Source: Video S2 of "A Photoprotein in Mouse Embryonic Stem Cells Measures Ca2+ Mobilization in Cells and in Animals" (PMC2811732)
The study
The authors put c-Photina, a mitochondrially targeted photoprotein that emits light on binding calcium when supplied with coelenterazine, into mouse embryonic stem cells (TBV2 line, 129S2/SvPas; clone 29). They test whether the transgenic cells can still differentiate in vitro and be used for calcium assays.

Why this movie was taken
It belongs to the morphological analysis of the cardiomyocyte differentiation assay. Embryoid bodies were formed in hanging drops (300 cells per drop) for 2 days, kept in suspension for 3 more days, then plated on gelatin-coated dishes at day 5. This one was filmed at differentiation day 20. It is a single greyscale panel that looks like transmitted light, probably phase contrast; the method for this movie is not stated. No stain or luminescence signal is described for it, so brightness should not be read as calcium. No stimulus is mentioned. There are 261 frames of 640 by 480 pixels; frame interval and scale are not given, and no clock or labels are visible.

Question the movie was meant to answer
What do the cells in this embryoid body do over time without added stimulus, and does any behaviour differ between parts of the field?

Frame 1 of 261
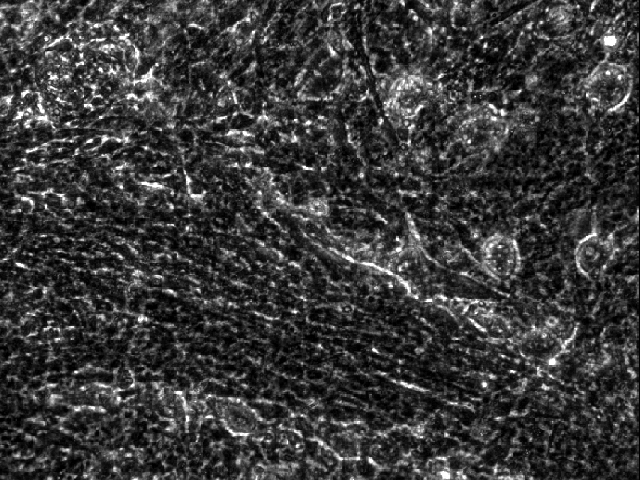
This embryoid body, fifteen days after plating, has spread into a mixed tissue in which stem cell descendants probably sit side by side as muscle-like, fibroblast-like and other cells. A broad sheet of elongated, closely packed cells or fibres runs in parallel across the lower half. Its long, sharply refracting border separates it from a looser region of rounded and spread cells, some with what look like nuclei and granular cytoplasm. A granular, rounded mass adjoins the aligned tissue on the other side. Alignment suggests tissue that bears or generates tension, but fibroblasts also align, and no sarcomeres can be resolved here, so I cannot call it cardiac from shape alone.

In other mouse embryoid bodies, immature cardiomyocytes depolarise spontaneously through pacemaker currents and calcium cycling by the sarcoplasmic reticulum. Calcium entering through L-type channels triggers further release, troponin binds it and myofilaments shorten; calcium reuptake and extrusion allow relaxation. Gap junctions spread each beat, while non-muscle neighbours are merely pulled.

With no stimulus mentioned, the movie asks whether such intrinsic activity exists, and where. The tissue looks intact and attached, but one frame cannot distinguish resting from contracting cells. Rhythmic shortening with recoil would point to cardiomyocytes; slow, one-way displacement would suggest migration.

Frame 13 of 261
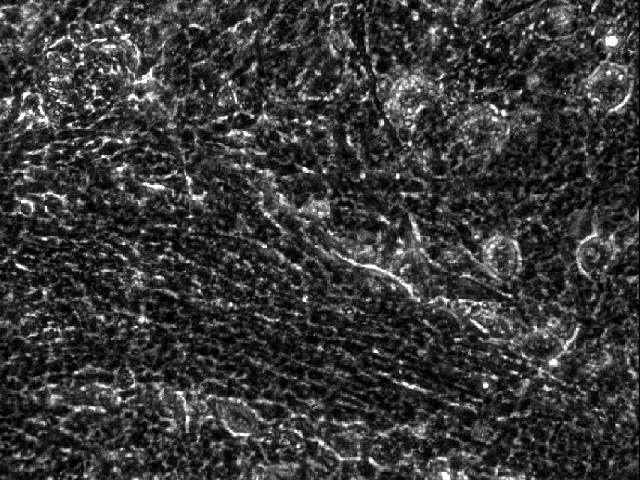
The tissue is relaxing from a contraction that was already under way when filming began, and then lies quiet. Over about the first five frames the aligned sheet's border and the spindle-shaped process slide away from the granular mass, and the sheet's far end recoils too. The nearest rounded cell moves about half as far as the border and the large outlined cell across the sheet about a sixth as far, so this is not a shift of the whole field. From frame 6 to frame 12 nothing moves clearly.

Fast recoil followed by rest is what muscle would do and slow migration would not. In other embryoid bodies, beating cells relax while calcium is pumped back into the sarcoplasmic reticulum or exported by sodium–calcium exchange, and pacemaker currents then bring the membrane slowly back to threshold. That probably explains the pause, but the start of this contraction was not filmed, and neither calcium nor voltage is seen. Smooth or skeletal muscle-like cells could also twitch. Without a frame interval, the length of the rest is unknown.

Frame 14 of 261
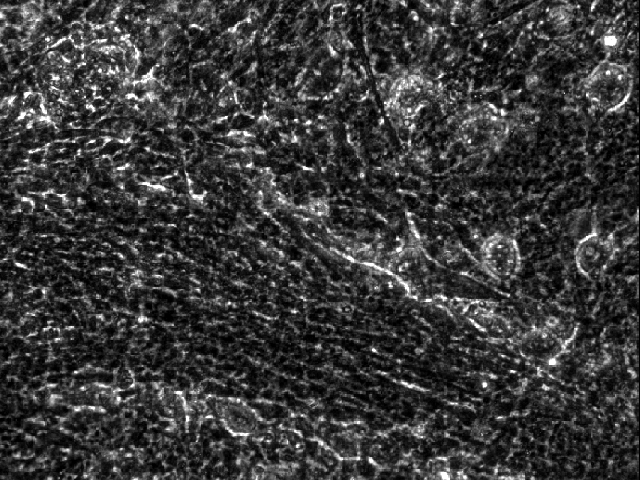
The tissue between the granular mass and the aligned sheet's border is shortening, the first twitch seen from its start. Within one frame the border, the flecks just beneath it and the spindle-shaped process shift together toward the granular mass. The fibres at the mass's edge move slightly the other way, toward the sheet, so the two sides draw together. The nearest rounded cell moves a little over half as far as the border and the large outlined cell on the opposite side of the sheet about a sixth as far, as a pull fading with distance would do.

This abrupt, converging movement fits the first phase of a beat, when calcium released from the sarcoplasmic reticulum binds troponin and lets myosin pull on actin. A faint stir inside the mass at frame 13 comes one frame before the sheet moves, so activity may begin there, but one weak lead cannot settle it. The spindle process could be contracting or simply dragged through its attachments. Recoil and repetition would support cardiomyocytes.

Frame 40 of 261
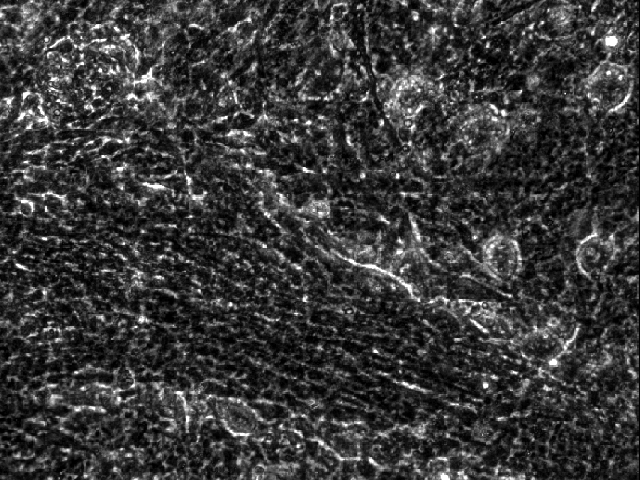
The tissue has completed its first full twitch and then a second one. The first peaks at frame 15, and the border, the flecks and the spindle-shaped process have recoiled most of the way by frame 19. At frame 28 they are pulled toward the granular mass again, peak at frame 29 and are nearly back at rest by frame 33. The resting position before and after is the same, which points to elastic recoil and argues against migration or slow fibroblast traction.

The second pull comes 14 frames after the first, with no stimulus mentioned, so the activity is already recurrent. The granular mass stirs at frame 27, one frame before the sheet, and it stirs again at frame 40, while the sheet is still at rest. The trigger may therefore lie in or near the mass, with excitation spreading to the sheet, probably through gap junctions.

In cardiomyocytes, relaxation follows when calcium is pumped back or exported and cross-bridges detach. That probably happened here, although calcium is not seen and smooth or skeletal muscle-like cells could also twitch.

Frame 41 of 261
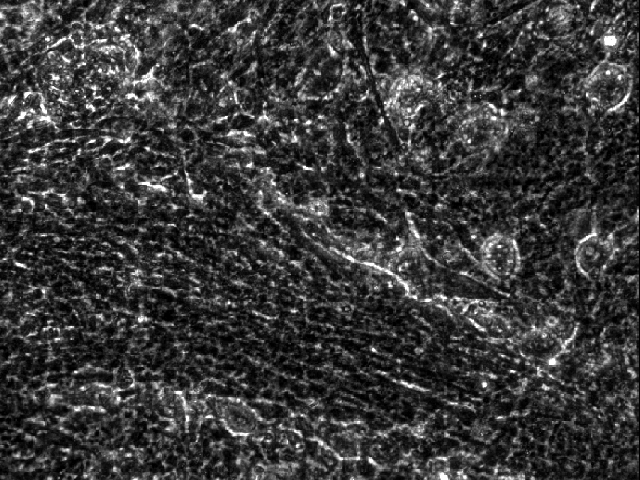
The tissue along the aligned sheet's border is shortening again, the third full twitch. In a single frame the border, the small flecks beneath it and the spindle-shaped process all shift toward the granular mass, as at frames 14 and 28. The border's upper end near that mass moves less, the nearest rounded cell moves about two-thirds as far as the border, and the large outlined cell across the sheet moves only slightly, as expected if attachments and matrix pass on a weakening pull.

The gaps so far are 14 and 13 frames, close to regular, which strengthens the case for spontaneous beating. The mass had already moved at frame 40, so it led the sheet by one frame for the third time, though the first lead was faint. Probably a pacemaker depolarisation in or near the mass triggers calcium release and cross-bridge cycling there, then spreads to the immature cardiomyocytes of the sheet. Neither voltage nor calcium is seen, and spontaneously active smooth or skeletal muscle remains possible.

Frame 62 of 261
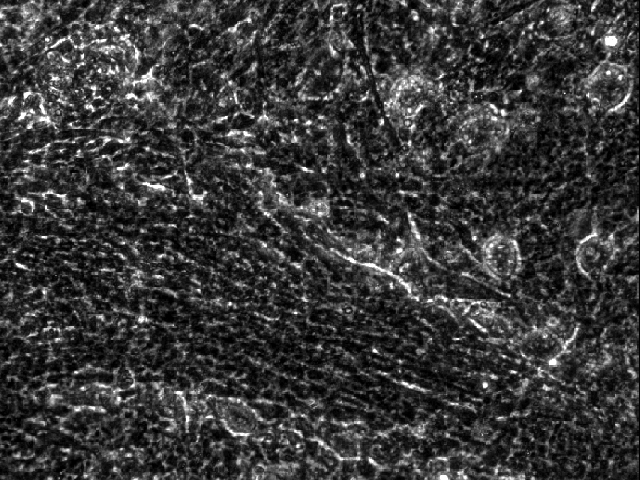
The third twitch spreads into the deep part of the sheet before it ends. At frame 42, one frame after the border, the sheet's far end jerks toward the granular mass, slightly farther than the border itself, while fibres in the middle of the sheet slide the opposite way. The deep sheet is therefore shortening along its own length. In the first two twitches those fibres were merely carried along with the border, so this region probably contains contractile cells that joined only this time.

Border and far end have recoiled almost fully by frame 46 or 47, and the tissue is quiet until frame 60. Probably calcium is cleared within a few frames and cross-bridges detach, letting stretched matrix spring back, and a longer pacemaker pause follows.

The mass stirs at frame 61, and by frame 62 the border has started to move again. This fourth onset comes 21 frames after the third, longer than the gaps of 14 and 13, so the rhythm is uneven.

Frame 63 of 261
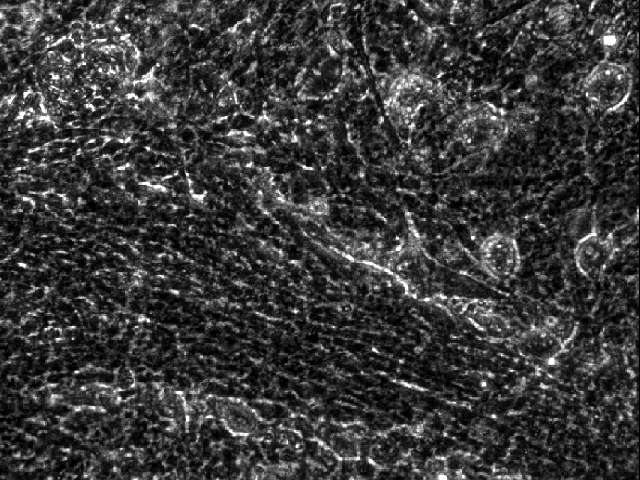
The fourth twitch, begun at frame 62, reaches full strength and again recruits the deep sheet. In one frame the border's bend and the spindle-shaped process move farther toward the granular mass. The sheet's far end moves more than either, while fibres in the middle of the sheet slide the opposite way and the large outlined cell across the sheet stays almost still. The nearest rounded cell follows by about half the border's movement.

Two contractile regions therefore seem to act together, one between the mass and the border and one along the deep sheet, as in the third twitch. Their near-simultaneous pull fits excitation passing from one to the other, probably through gap junctions, rather than two unrelated pacemakers, though no electrical signal is seen.

The gaps of 14, 13 and 21 frames are recurrent but not strictly regular. Immature cardiomyocytes can beat unevenly when pacemaker depolarisation or calcium cycling varies, and that is probably the basis here. Other spontaneously active muscle remains possible.

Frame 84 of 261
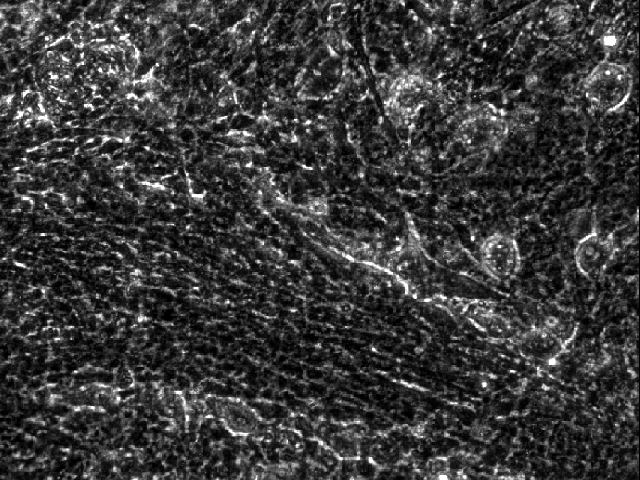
The contractile tissue has completed its fourth twitch and is at the height of its fifth. By frame 67 the border, the spindle-shaped process and the sheet's far end have recoiled almost fully, and they rest through frame 81. The border moves at frame 82 and is fully pulled toward the granular mass at frame 84.

This time the deep sheet does not shorten on its own. Its fibres are carried along with the border, and its far end moves only about a third as far as the border. The nearest rounded cell is drawn about half as far, and the large outlined cell about a quarter as far, more than in the last two twitches. When the deep sheet stays relaxed, the pull from the border probably reaches across it.

The onset comes 20 frames after the fourth, and no lead by the mass shows before it, so any lead here was shorter than a frame. Spontaneous beating is now the best reading. Probably, calcium clearance allows quick relaxation and a slower pacemaker depolarisation sets the pause. The muscle type remains unproven.

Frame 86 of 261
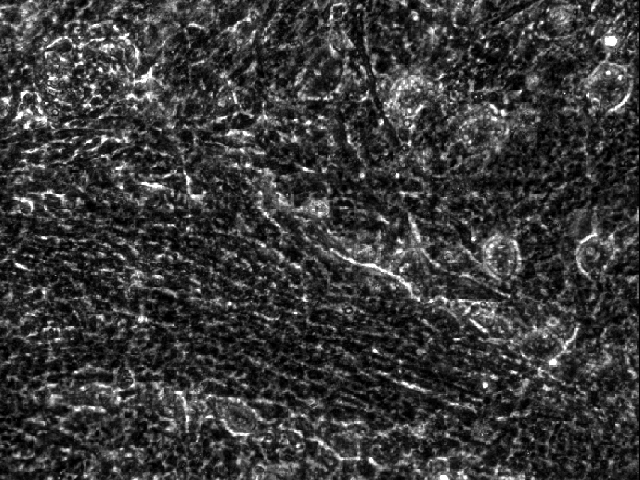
The aligned sheet's contractile tissue is relaxing from its fifth twitch. The bend in the border slides away from the granular mass in two similar steps, at frames 85 and 86, and has covered about two-thirds of its return. The spindle-shaped process recoils as far as the border, the nearest rounded cell about half as far, and the large outlined cell across the sheet a little. The neighbours thus return in proportion to how far they had been drawn in, as passive tissue tethered by matrix would.

Shortening reached its height within one or two frames of the start of each twitch, whereas release is spread over at least these two and is not finished. Slower release than onset would suit muscle: activation by calcium is abrupt, but relaxation must wait for calcium to be pumped away and cross-bridges to detach, after which stretched matrix and neighbours probably restore the border's position. The recoil confirms the fifth onset as a twitch, though it does not identify the muscle type.

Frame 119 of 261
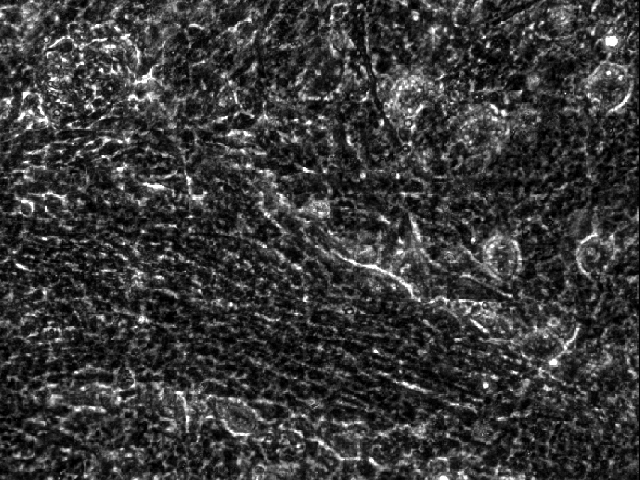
The contractile tissue finishes relaxing from its fifth twitch by about frame 90, rests, and then twitches a sixth time. At frame 105 the border moves toward the granular mass, and at frame 106 it is fully pulled. At that moment the sheet's far end is drawn even farther, while fibres in the middle of the sheet slide the opposite way. Everything has recoiled by about frame 111, and the tissue is at rest to frame 119.

The deep sheet has therefore shortened along its own length in the third, fourth and sixth twitches but not in the first, second or fifth. The border pulled about equally hard each time. Excitation probably reaches the deep sheet only in some beats, as it could where coupling between cells is weak, although conduction is not seen.

The sixth onset comes 23 frames after the fifth, the longest gap so far. Return to the same resting position after each twitch still favours elastic recoil over migration or lasting contracture.

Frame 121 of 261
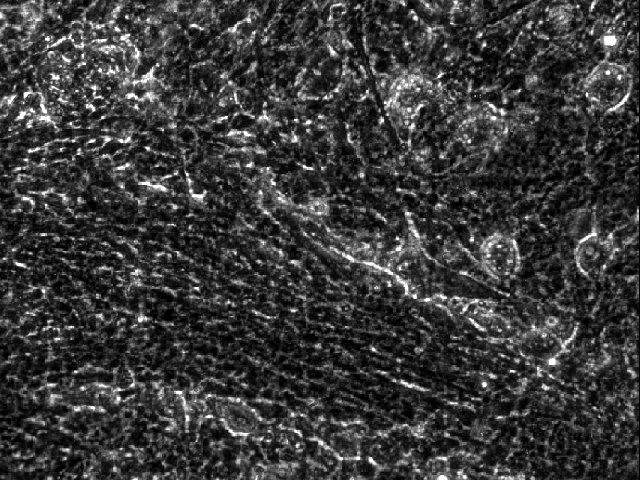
The contractile tissue along the aligned sheet's border is twitching again, the seventh full twitch. The granular mass moves first, at frame 120, with only a slight stir of the border. Within the next frame the border's bend is pulled toward the mass and sharpens into a kink like that at frame 84. The spindle-shaped process follows nearly as far, the nearest rounded cell about half as far, and the large outlined cell across the sheet about a quarter as far. Fibres in the middle of the sheet move with the border, so the deep sheet is being carried and is not yet shortening on its own.

The lead of the mass over the border is clearer here than in the first twitches. It suggests that beats start in or near the mass and spread outward, probably as a depolarisation passed through gap junctions that triggers calcium release and cross-bridge cycling.

This onset comes 16 frames after the sixth, against gaps of 13 to 23 before. Spontaneously beating cardiomyocytes fit best, still without proof of muscle type.

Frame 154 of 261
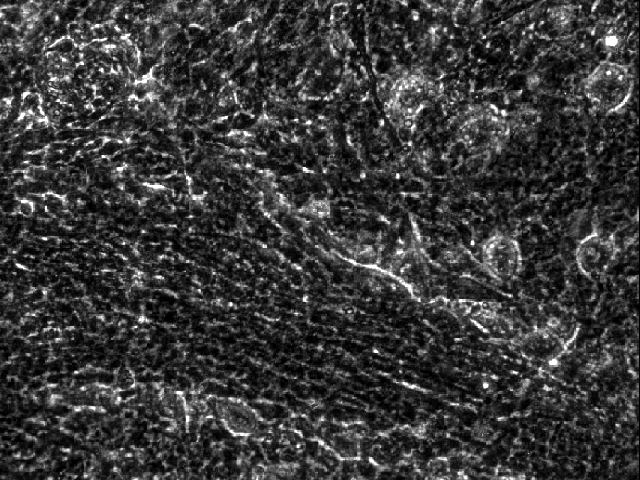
The contractile tissue completes its seventh twitch, produces an eighth and returns to rest. The seventh peaks at frame 122, and the border's bend has lost its kink by about frame 126. The mass moves at frame 139, the border follows at frame 140, the pull peaks at frame 141 and it has mostly gone by frame 145. From about frame 147 to frame 154 little moves.

In neither twitch does the deep sheet shorten on its own. Its fibres ride with the border, and the large outlined cell across the sheet is drawn in slightly each time. The two kinds of twitch therefore differ in how far contraction spreads and hardly at all in how strongly the border is pulled.

The gap of 19 frames lies inside the earlier range. Each time calcium is probably pumped away and cross-bridges release within about five frames of the peak, and stretched matrix restores the resting shape before pacemaker cells reach threshold again.

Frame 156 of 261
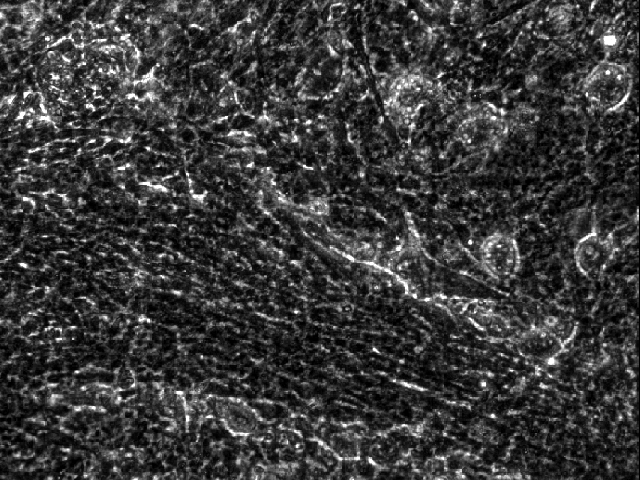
The contractile tissue along the aligned sheet's border is shortening again, the ninth full twitch. The border's bend starts toward the granular mass at frame 155, moves further at frame 156 and sharpens into its familiar kink. The spindle-shaped process is drawn about as far, and a small ring-shaped fleck inside the sheet slightly less.

The deep sheet joins in at frame 156. Its far end is pulled farther than the border, fibres in its middle slide the opposite way, and the large outlined cell across the sheet stays put. The rounded cells shift toward the mass by roughly half the border's movement, as a weakened pull passed through matrix would produce. The far end again lags the border by about a frame, which fits excitation arriving there after the border, though a force that builds more slowly could look the same.

The onset comes 15 frames after the eighth, within the range of 13 to 23 seen so far. Pacemaker timing varies, but there is no sign that it is slowing.

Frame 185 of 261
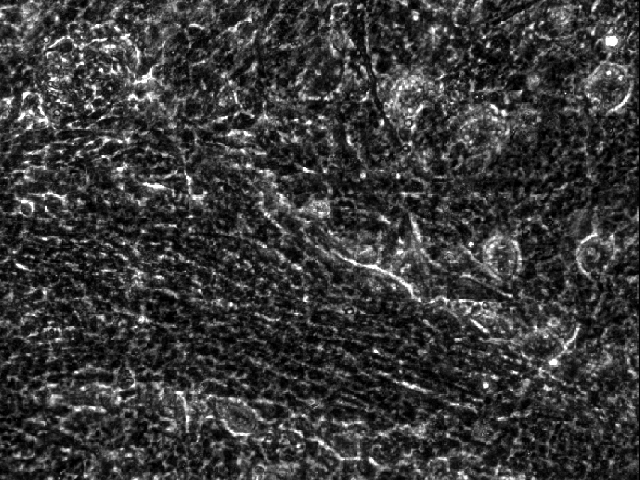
The sheet relaxes from its ninth twitch and then rests while the granular mass contracts alone. By frame 161 the border's bend has smoothed into a gentle curve, with the spindle-shaped process and the sheet's far end springing back alongside it. At frame 168 the mass starts to move, its side facing the spread tissue is drawn inward to a maximum near frame 170, and it recovers by about frame 175. The border, spindle process, rounded cells and deep sheet stay still throughout.

This local twitch starts 13 frames after the ninth onset, when another beat could be expected. It shows that cells in the mass contract by themselves and are not merely tugged by the sheet. Probably pacemaker activity there fired on time but failed to spread. The sheet had answered after gaps of 13 and 14 frames before, so incomplete recovery alone is a weak explanation. In cardiac tissue, excitation passes through gap junctions and can be disturbed by fibroblasts or matrix between muscle cells [PMC4217357]. A separate group of beating cells in the mass is the alternative, and no electrical signal is seen.

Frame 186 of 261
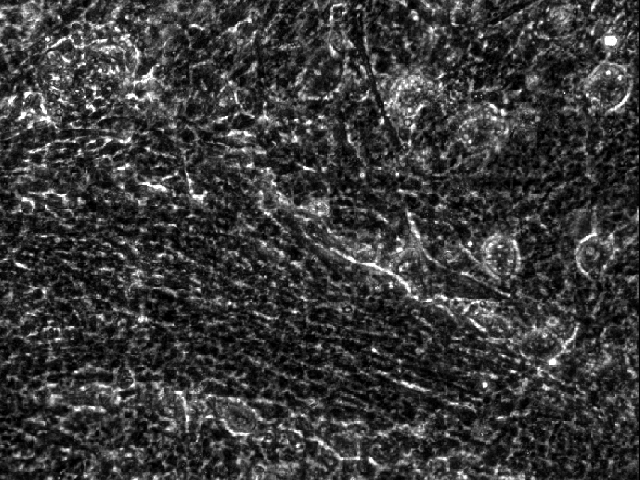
The contractile tissue along the aligned sheet's border is shortening again, the sheet's tenth full twitch. Between frames 185 and 186 the border's bend moves toward the granular mass and its gentle curve sharpens into a kink. The spindle-shaped process moves about as far, the nearest rounded cell rather more than half as far, and the large outlined cell across the sheet only slightly. The mass shows a faint stir at frame 185, one frame ahead. This abrupt onset fits calcium-triggered cross-bridge cycling, though calcium is not seen.

The sheet has waited 31 frames, the longest gap so far, but the mass has not. It contracted alone at frame 168, about 13 frames after the ninth twitch and 18 before this one, both ordinary gaps. The long pause in the sheet is therefore probably one dropped beat, an impulse that did not leave the mass, with pacemaker firing itself little changed. Now the impulse has spread again, so whatever blocked it was temporary.

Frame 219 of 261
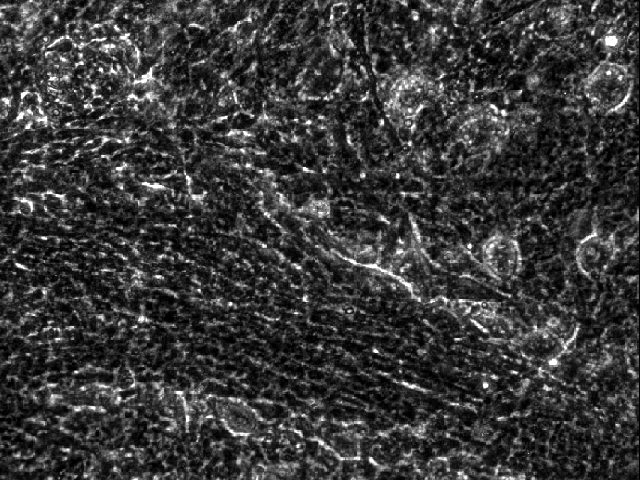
The sheet finishes its tenth twitch and then beats twice more. At frame 187 the deep sheet joins the tenth: its far end is pulled farther than the border while fibres in its middle slide the opposite way. Most of the recoil is complete by about frame 191. The eleventh twitch starts at frame 201, peaks at 202 and has mostly recoiled by frame 206. The twelfth starts at frame 213, peaks at 214 and is almost over at frame 219. The mass moves one frame before each of these two, and neither recruits the deep sheet.

The gaps of 15 and 12 frames make this the fastest stretch so far. After its long wait the sheet beats promptly, so the missed beat did not mark a lasting failure. The deep sheet joined after the 31-frame gap and not after the 15- or 12-frame gaps, as if it needed longer to recover, but it has also joined after 13 and 15 frames, so recovery time cannot be the whole reason. Patchy coupling is probably involved, although conduction is not seen.

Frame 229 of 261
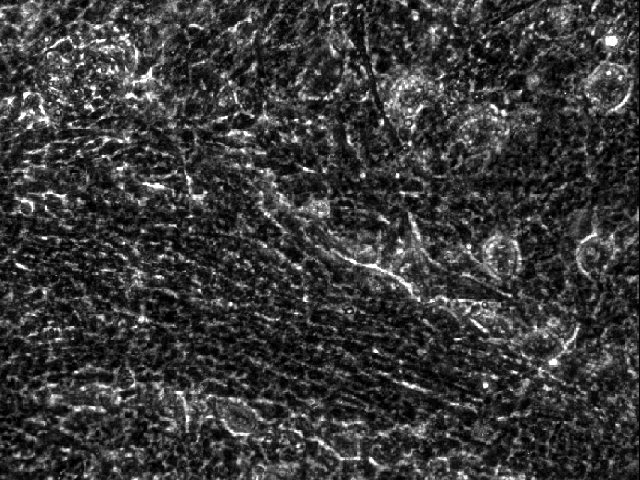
The sheet's contractile tissue rests after its twelfth twitch, and at the end of this stretch the granular mass begins the next beat. From frame 219 to frame 228 the border's bend keeps its gentle curve, and the spindle-shaped process, the nearest rounded cell and the large outlined cell across the sheet hold their positions, apart from a slight final recoil in and around the mass. Probably calcium is low and cross-bridges are detached while pacemaker cells climb toward threshold, but neither is seen.

At frame 229 the mass moves clearly and the border only slightly. The mass has now moved before the sheet in most twitches, and no twitch has started in the sheet first. This order fits a pacemaker region in or near the mass that drives the sheet. The movement at frame 168 stayed in the mass, so a start there does not guarantee that the sheet will follow.

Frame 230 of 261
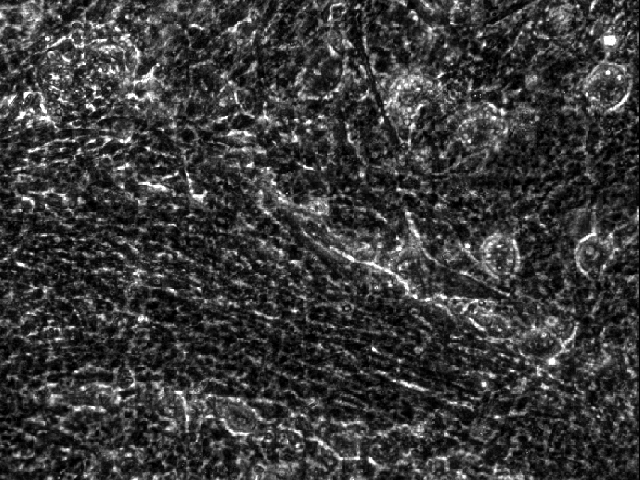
The contractile tissue is shortening across the sheet, its thirteenth full twitch, one frame after the granular mass began to move. In one frame the border's bend and the spindle-shaped process move well toward the mass and the border's far end turns down more sharply. The nearest rounded cell follows by a little over half as much, and the large outlined cell across the sheet hardly moves. This time the impulse has left the mass.

The sheet's far end already moves as far as the border, so the deep sheet is probably being recruited in this beat as well. Neighbours outside these regions are passively pulled, as the fading movement with distance suggests.

Counted from the twelfth onset at frame 213, the gap is 17 frames, near the middle of the range seen so far. Pacemaker timing in these probable immature cardiomyocytes varies moderately around one rhythm, with no steady speeding up or slowing. Voltage and calcium are not seen.

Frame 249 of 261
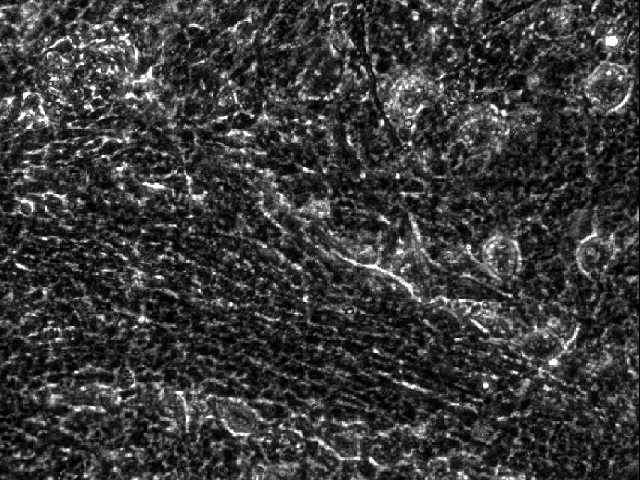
The thirteenth twitch reaches its peak, relaxes and is followed by a rest. At frame 231 the deep sheet is fully recruited: its far end is pulled farther than the border while fibres in its middle slide the opposite way and the large outlined cell stays nearly still. By frame 233 the border has recoiled about halfway, and by about frame 236 it and the spindle-shaped process are close to their resting curve, where they stay to frame 249. The outlying cells drift back by less, as expected for a pull weakened through shared matrix.

Recoil over about five frames, then a rest of about twelve, fits prompt calcium removal and cross-bridge release followed by slower pacemaker depolarisation, although neither is seen.

At frame 249 the granular mass moves sharply while the sheet is still at rest. This is the same order as at frames 120 and 229, and it again places the start of the beat in or near the mass.

